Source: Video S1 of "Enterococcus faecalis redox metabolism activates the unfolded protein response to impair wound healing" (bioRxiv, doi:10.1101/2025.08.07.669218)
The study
The authors examine how the wound-associated bacterium E. faecalis affects the unfolded protein response (UPR, a response to endoplasmic reticulum stress) and wound repair, using mouse wounds and cultured cells.

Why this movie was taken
It belongs to an in vitro scratch wound assay. Confluent monolayers of HaCaT human keratinocytes in 12-well plates were scratched with a P200 pipette tip. Three panels, labelled left to right: Uninfected, Infected (E. faecalis, 600 bacteria per host cell) and Tunicamycin (2.5 µg/ml, a drug that blocks protein glycosylation in the endoplasmic reticulum, used as a UPR positive control). Infection lasted 3 h; cells were then washed and given medium with gentamicin and penicillin to kill extracellular bacteria, and imaged. Brightfield, 10x objective, no fluorescent marker; 37°C, 5% CO2. The methods give one image every 30 min for 45 h; whether the movie covers all of this is unsure. No clock or scale bar is visible in the first and last frames.

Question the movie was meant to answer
How do the cells and the scratched gap behave over time in each of the three conditions?

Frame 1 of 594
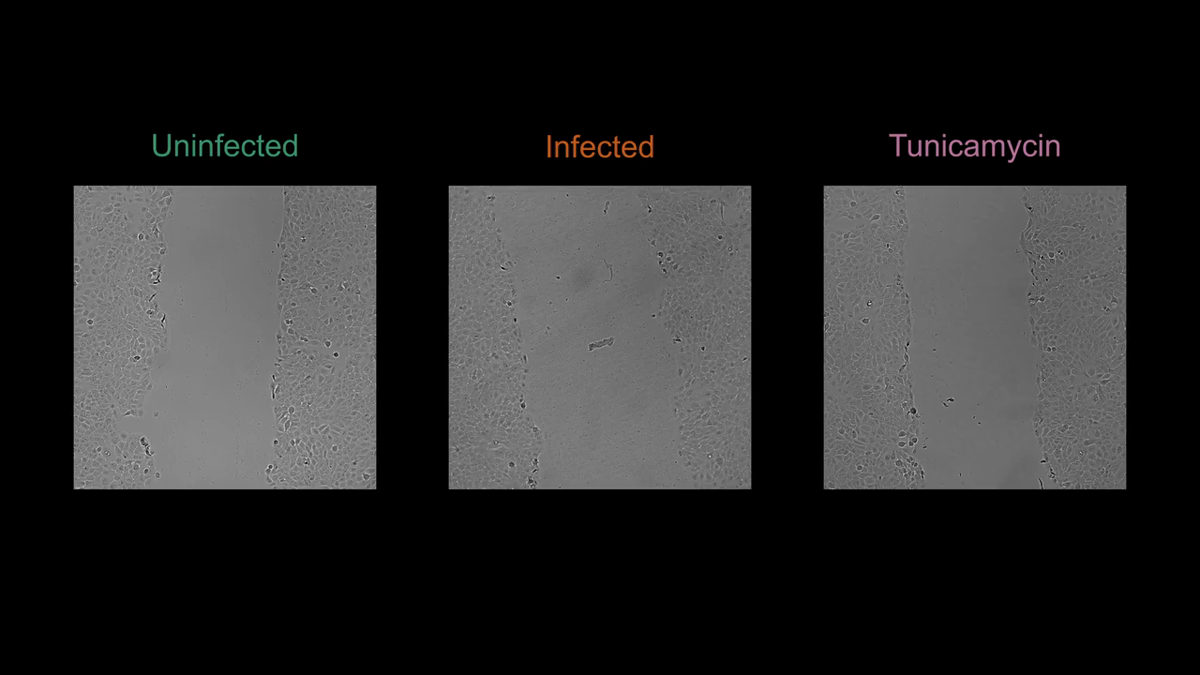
HaCaT keratinocytes form an epithelial sheet, held together by cadherin junctions and desmosomes and anchored to the plastic through integrins. In such sheets, a scratch gives border cells a free edge. They normally polarise through Rac-driven actin, extend lamellipodia and pull the followers along by their junctions, while division adds cells behind. This depends on the endoplasmic reticulum, which folds and glycosylates integrins, cadherins and secreted matrix. Tunicamycin blocks N-glycosylation, so unfolded proteins accumulate and trigger the UPR; the experiment asks whether keratinocytes exposed to E. faecalis close the gap normally, or falter as ER-stressed cells might.

At present all three sheets are freshly wounded and not visibly migrating. Behind each edge the cells are still tightly packed and polygonal, and dark, folded or rounded cells line the borders, probably torn or crushed by the tip. In the uninfected close-up, the margin is ragged, with a cell-free notch on one side and no broad lamellipodia evident. The infected sheet does not look grossly damaged, but its gap starts wider than the others, so edge advance will be a fairer measure than remaining gap. Fine specks there could be bacteria or debris; intracellular bacteria and UPR activity cannot be seen in brightfield.

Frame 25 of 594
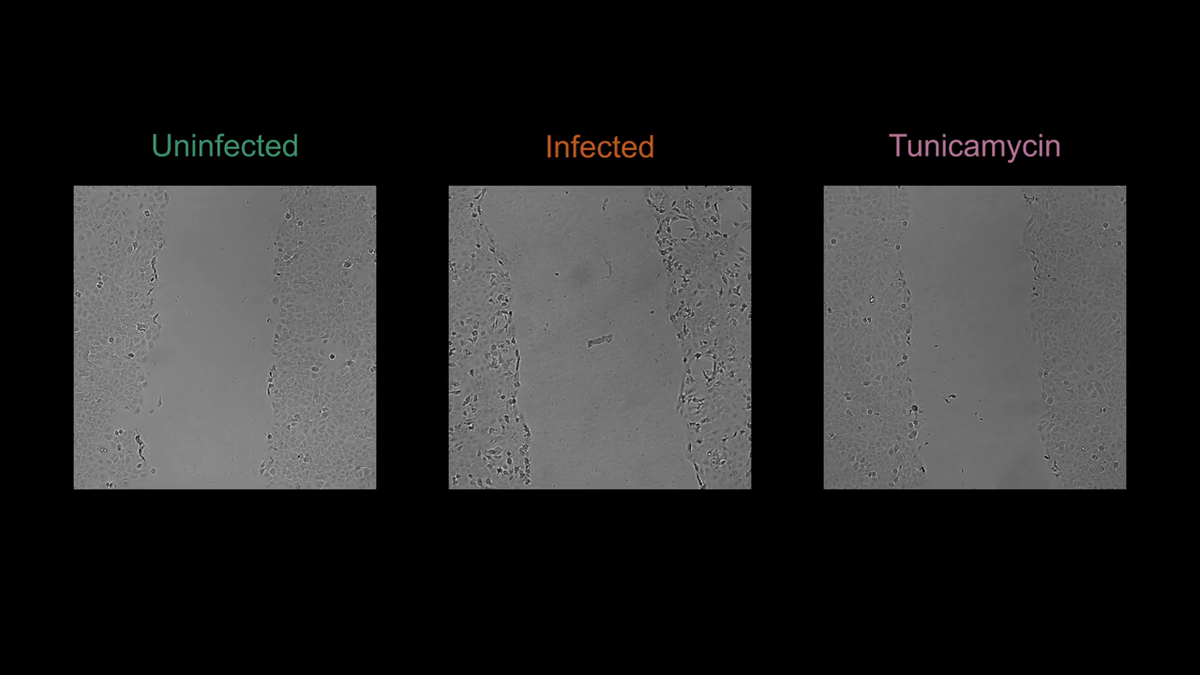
The infected keratinocytes are losing sheet integrity within about 2 h of imaging, while the other two sheets stay confluent. They look nearly intact at first. Small foci of shrunken, dark cells appear by mid-interval, and by the end such cells lie deep behind both margins, with bare holes opening among them and thin strands bridging some holes. Patches of flat cells remain in between, so the collapse is patchy. Both borders draw back, widening the gap by about a seventh. This spread implicates the exposure rather than the scratch. Contraction with weakened junctions or matrix attachment could produce it. The bacteria were washed off before imaging, so this is probably delayed damage: secreted proteases, or hydrogen peroxide, by which E. faecalis drives oral keratinocytes into apoptosis [PMC12838318], are candidates. Brightfield cannot separate these, or show whether the cells can recover.

Uninfected cells remain joined, their edge barely ahead of its start. A few round up, appear as doublets and flatten again, as dividing cells do. Tunicamycin-treated cells stay packed with static edges, and a few of them also round up and pair, so division has probably not stopped there yet. The infected collapse does not resemble the drug's effect so far, though ER stress often takes hours to alter cell shape.

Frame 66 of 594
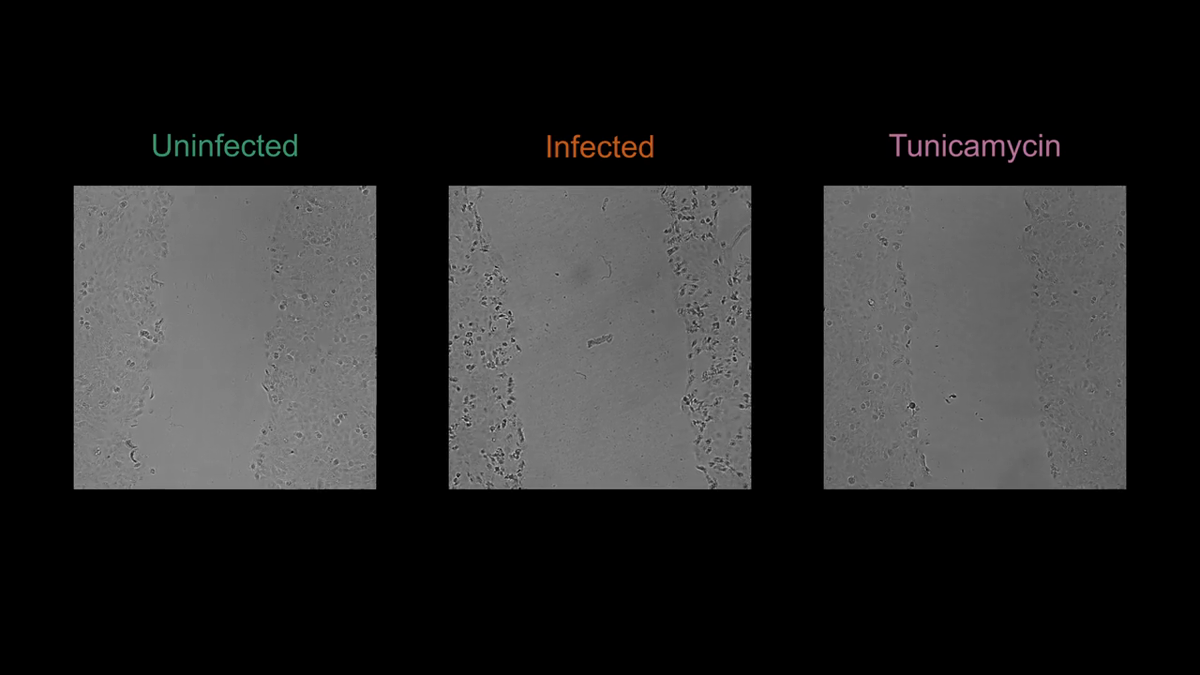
The infected keratinocytes go on contracting, and their sheet is breaking into clumps. Compact dark cells nearly double in number, while thin, flat cells still lie between many of them, so not every cell has rounded. Both margins draw back, leaving the gap about a quarter wider than at the start. No cell moves into it. The fastest collapse was earlier; this slower phase suggests that lost adhesion is not being restored. Dying cells or living, contracted ones could both look like this, and many remain attached, so recovery is still possible.

The uninfected sheet stays continuous and becomes somewhat busier. A few more cells behind the edge round up, some resolve into doublets, and the rounded positions keep changing, which fits ongoing mitosis, although a dark sphere that persists for most of the interval is more likely dead. The border creeps forward only slightly, in its lower stretch, so division is not yet producing much closure.

Tunicamycin-treated cells remain cohesive, with almost fixed edges. Their outlines fade, as do those of uninfected cells to a lesser degree, while loose debris stays crisp. The cells have therefore probably become flatter, and because both sheets do this it is not evidence of ER stress.

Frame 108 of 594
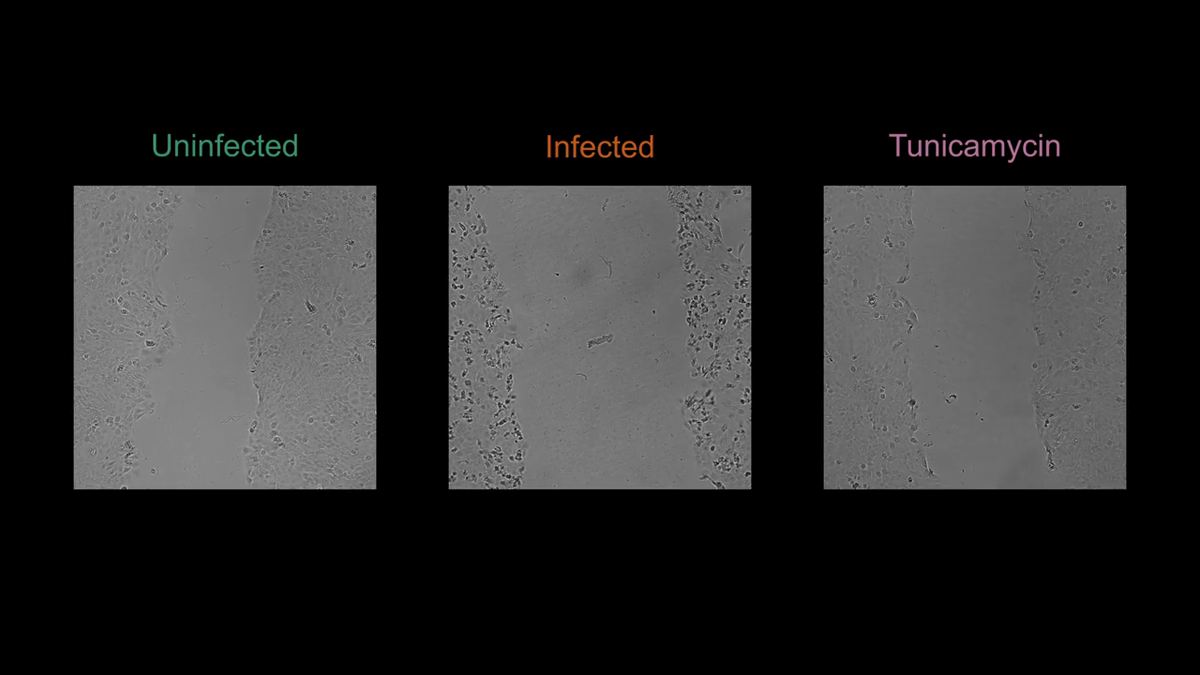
The uninfected keratinocytes are starting to move as a sheet. The denser margin advances through the whole interval, a little faster toward the end, with a smoother, bowed front, while the opposite margin hardly moves; together they have closed about a sixth of the gap. Rounded cells come and go throughout, and about as many are present at the end as at the start, so probable mitoses accompany the advance rather than preceding it. That fits leaders crawling on the plastic and passing tension backward through their junctions, while division supplies cells. Crowding in the denser sheet could also push its front. A dark clump lying over the sheet late on is probably dead cells, and does not disrupt it.

The infected cells show no recovery: dark cells stay compact, flat ones persist between them, and both margins slip back a little further. Without a continuous sheet to pull on, they cannot form a migrating front.

Tunicamycin-treated cells remain cohesive, but gain only about a twentieth of their gap, mostly at one margin. The difference from the uninfected sheet is now emerging, consistent with impaired glycoprotein supply (keratinocytes whose β4 integrin lacks N-glycans make poor lamellipodia and move less [PMC3206902]), though not proof of it.

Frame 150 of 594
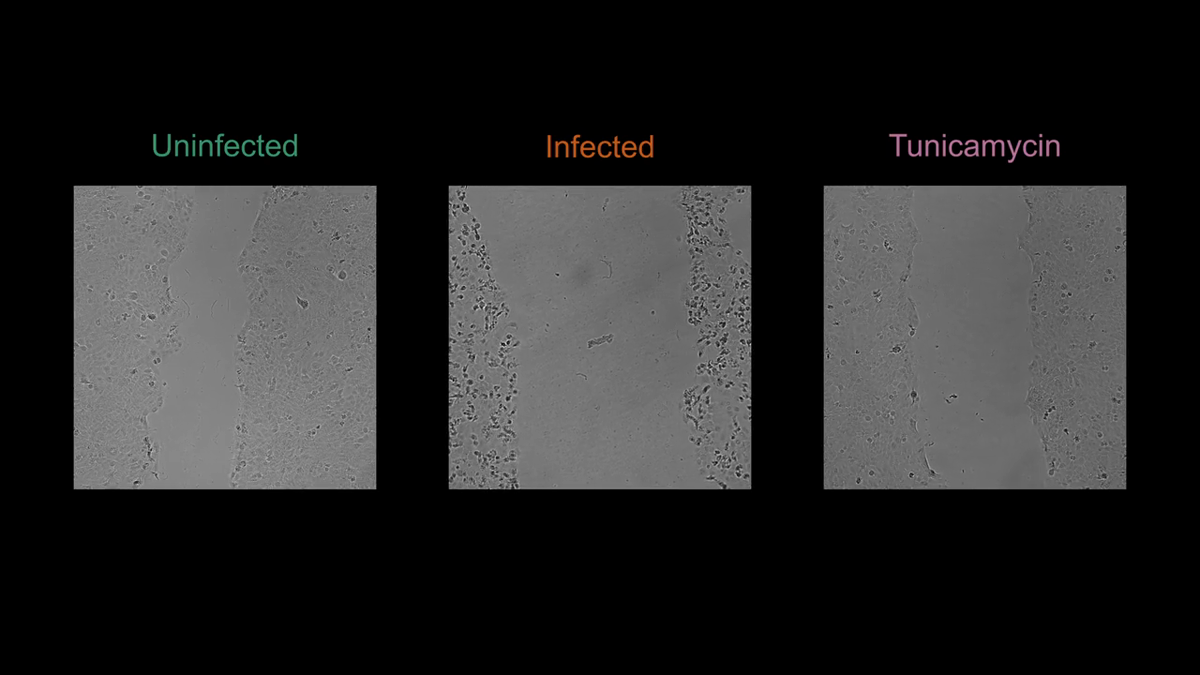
The uninfected sheet is now closing steadily, from both sides, and about two fifths of the gap is gone. The denser margin keeps its pace. The opposite margin, which had lagged, now gains at least as much, faster in the second half and most in its upper and lower stretches, with its central tongue moving least. The fronts stay joined as they go, which fits crawling by border cells coupled through junctions to their followers.

Division accompanies this movement. Several cells near the lower part of the denser margin round up early, and most of that cluster resolves later. On the other side, a round cell at the border becomes a doublet within one 30-min image step late on, probably a mitosis in the front itself. The front still advances while such cells round up, so neighbours probably hold it together.

Infected keratinocytes remain contracted, with slight further retreat of both margins and no rebuilt sheet; the gap is now about a third wider than at the start. Tunicamycin-treated cells stay cohesive with little net advance. Some of their border cells show thin, smoothly curved free edges, as if spread on the plastic, yet gain no ground. Cohesion and spreading without progress suggest weak protrusion or adhesion turnover, but reduced proliferation could also contribute.

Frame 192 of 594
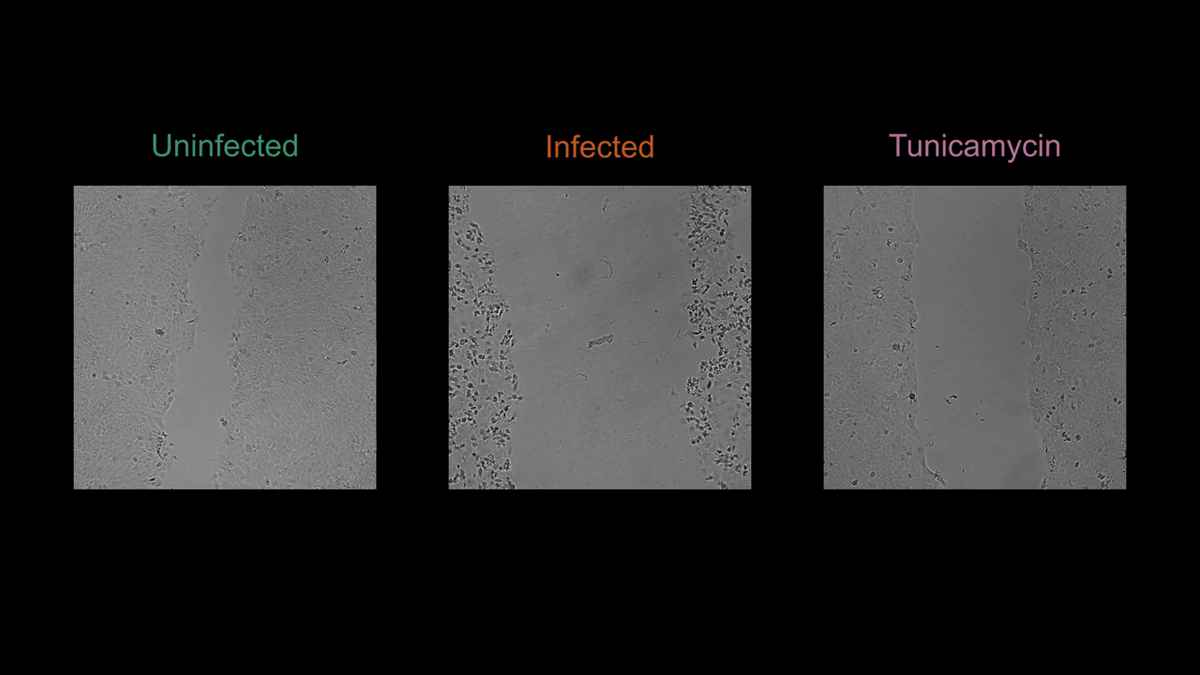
The uninfected keratinocytes now close the gap from both sides, leaving it little more than a third of its starting width. The margin that lagged at first leads: its central tongue advances early and then slows, while cells in the recess below keep coming forward. The opposite front gains more slowly, mostly above and below its centre. Joined fronts with changing local leaders fit lamellipodial crawling coordinated through junctions, with cells pulling slower neighbours along. The border doublet noted earlier flattens into the front, strengthening the case for mitosis. A dark sphere sitting on the opposite border late on stays single, so it is more likely a dying or loose cell than a dividing one.

The infected gap has stopped widening. Most cells remain dark and contracted, but one leaves the far margin near mid-interval and switches between triangular and spindle outlines from image to image just ahead of it. Passive drift would not reshape a cell, so at least some infected cells are alive and protruding, although no sheet forms.

Tunicamycin-treated cells stay cohesive with minimal advance. Some dark, rounded cells behind one margin stand in a row for about 2 h without resolving, so dying is likelier than dividing. Cohesion alone is clearly not enough for timely closure.

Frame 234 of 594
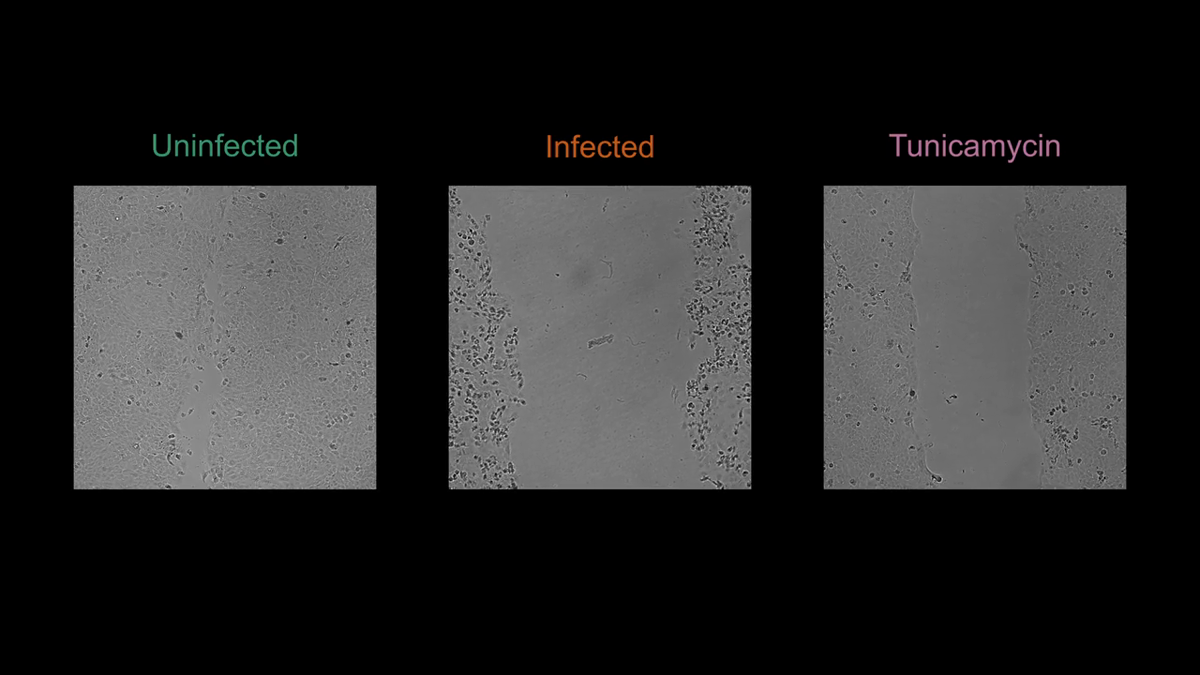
The uninfected keratinocytes are beginning to fuse their two fronts. Both margins advance, and late in the interval they meet at narrow necks, first in the upper part of the field and then, by the very end, along the central tongue. This pinches off a slim slit between the necks and leaves a wider pocket below, where the fronts began farther apart. The gap therefore closes like a zipper, from its narrowest stretches outward. When epithelial fronts touch, lamellipodia normally stop and new cadherin junctions form; that is probably starting here, although brightfield shows contact, not junctions. Small dark bodies become about twice as common over the sheet and gap, probably dead cells, cells squeezed out by crowding, and some mitoses, without stopping closure.

Tunicamycin-treated cells keep almost stationary edges, but a cluster of dark, contracted cells forms early behind one margin and grows, and smaller groups appear behind the opposite margin by the end. Because they do not resolve as mitoses should, local death or detachment is now more likely, consistent with prolonged ER stress.

Infected cells stay contracted, with no clear further rounding, and they still form no front. The cell ahead of the far margin keeps changing shape but travels little.

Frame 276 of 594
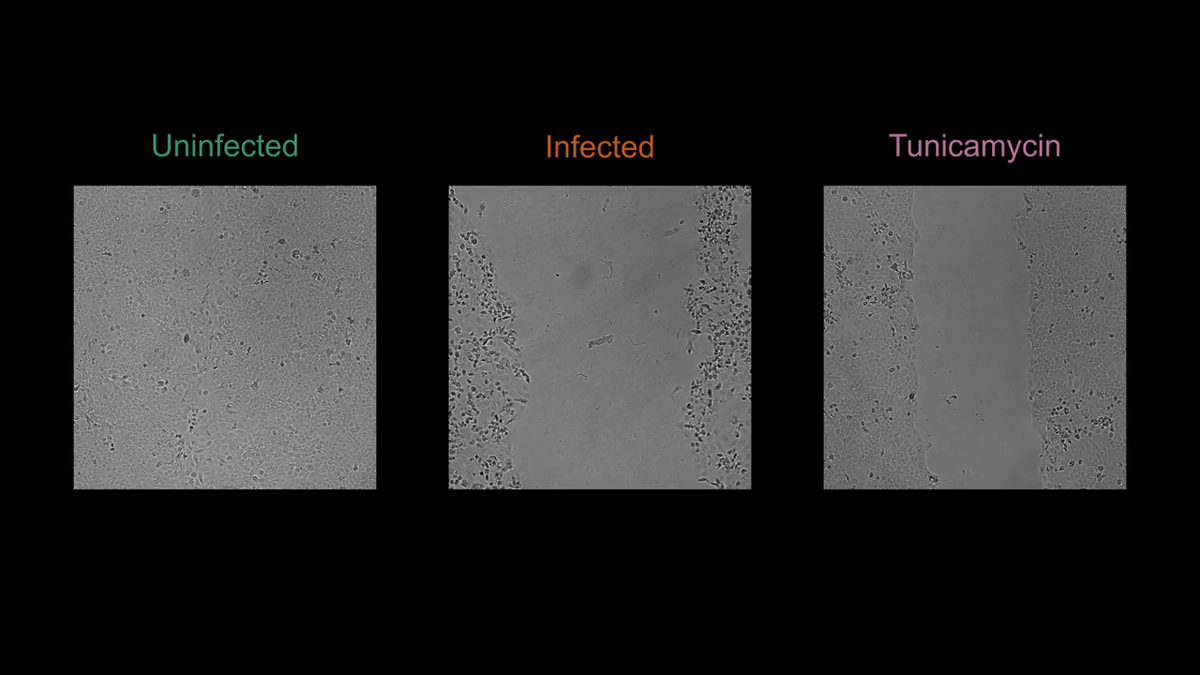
The uninfected keratinocytes have all but sealed the wound. The upper slit disappears first, then the lower pocket narrows from its sides and its upper tip, leaving at most a small cell-free patch along the seam. Spindle and teardrop-shaped cells fan into that tip, as expected if border cells crawl in and pull on neighbours through their junctions; an actin purse-string may help, but cannot be seen. Once neighbours surround them, front cells normally stop protruding (contact inhibition) and join the sheet. Dark bodies over the sheet and seam keep increasing, probably dead or extruded cells for the most part, and closure proceeds around them.

In the tunicamycin sheet, the groups of dark, contracted cells grow behind both margins. Such bodies are no commoner in total than over the uninfected sheet, but here they pile into clusters, so damage is spreading locally, probably as prolonged ER stress turns toward death. Both edges stay almost fixed.

Infected cells still form no sheet. Some look more angular or elongated, several spindle-shaped cells now lie ahead of the far margin and change shape, and part of the near margin bulges forward slightly, so the earlier rounding was not uniform or final. Limited respreading is likely, but there is no collective advance.

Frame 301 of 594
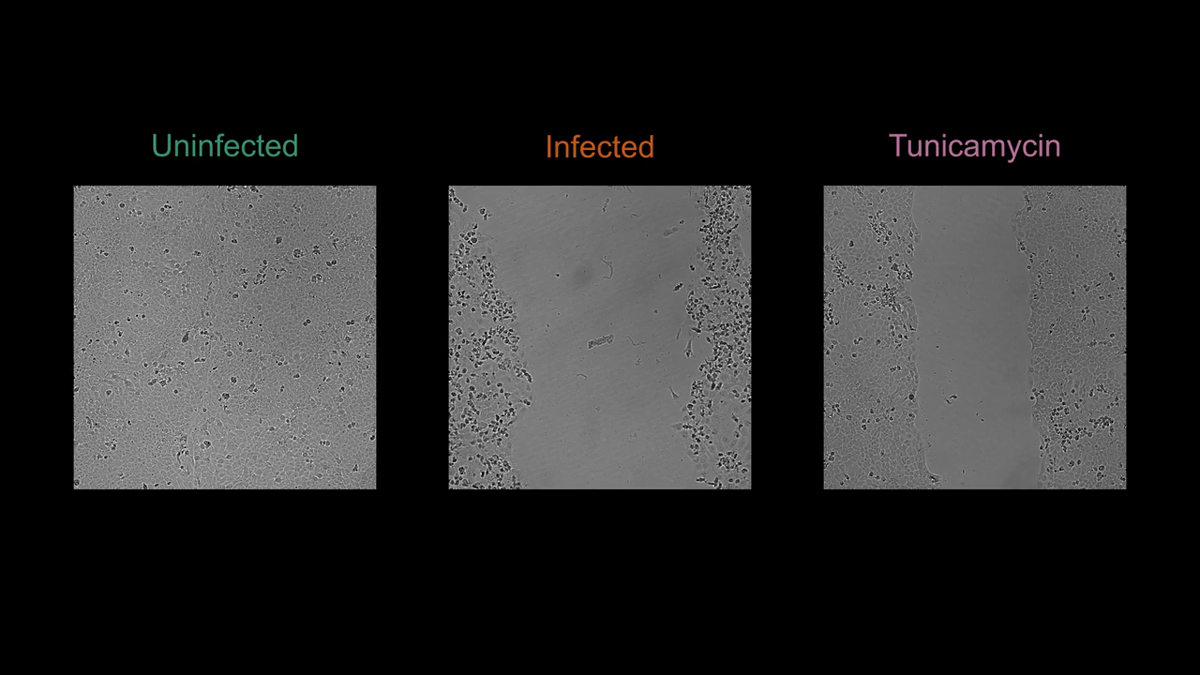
The uninfected keratinocytes have completed closure and now form one continuous sheet. No cell-free patch remains along the seam, and polygonal outlines run across the former gap, as expected when front cells lose their crawling polarity and are held in place by neighbours. Some round cells and doublets appear or vanish early on, so probable mitoses continue after the gap shuts. Many lobed dark clumps stay put and do not resolve, fitting dead or extruded cells on a crowded sheet.

Tunicamycin-treated cells keep their gap open, with fixed edges and persistent clusters of contracted cells. Those behind the margins still form a sharply outlined cobblestone, so failed closure does not require sheet-wide collapse. Infected cells also leave the gap open; a few elongated ones sit ahead of one margin, showing limited individual spreading and movement, but no joined front forms.

From mid-interval all three panels hold the final image, reached about 24 h into imaging, so the stillness is not evidence that the cells stopped.

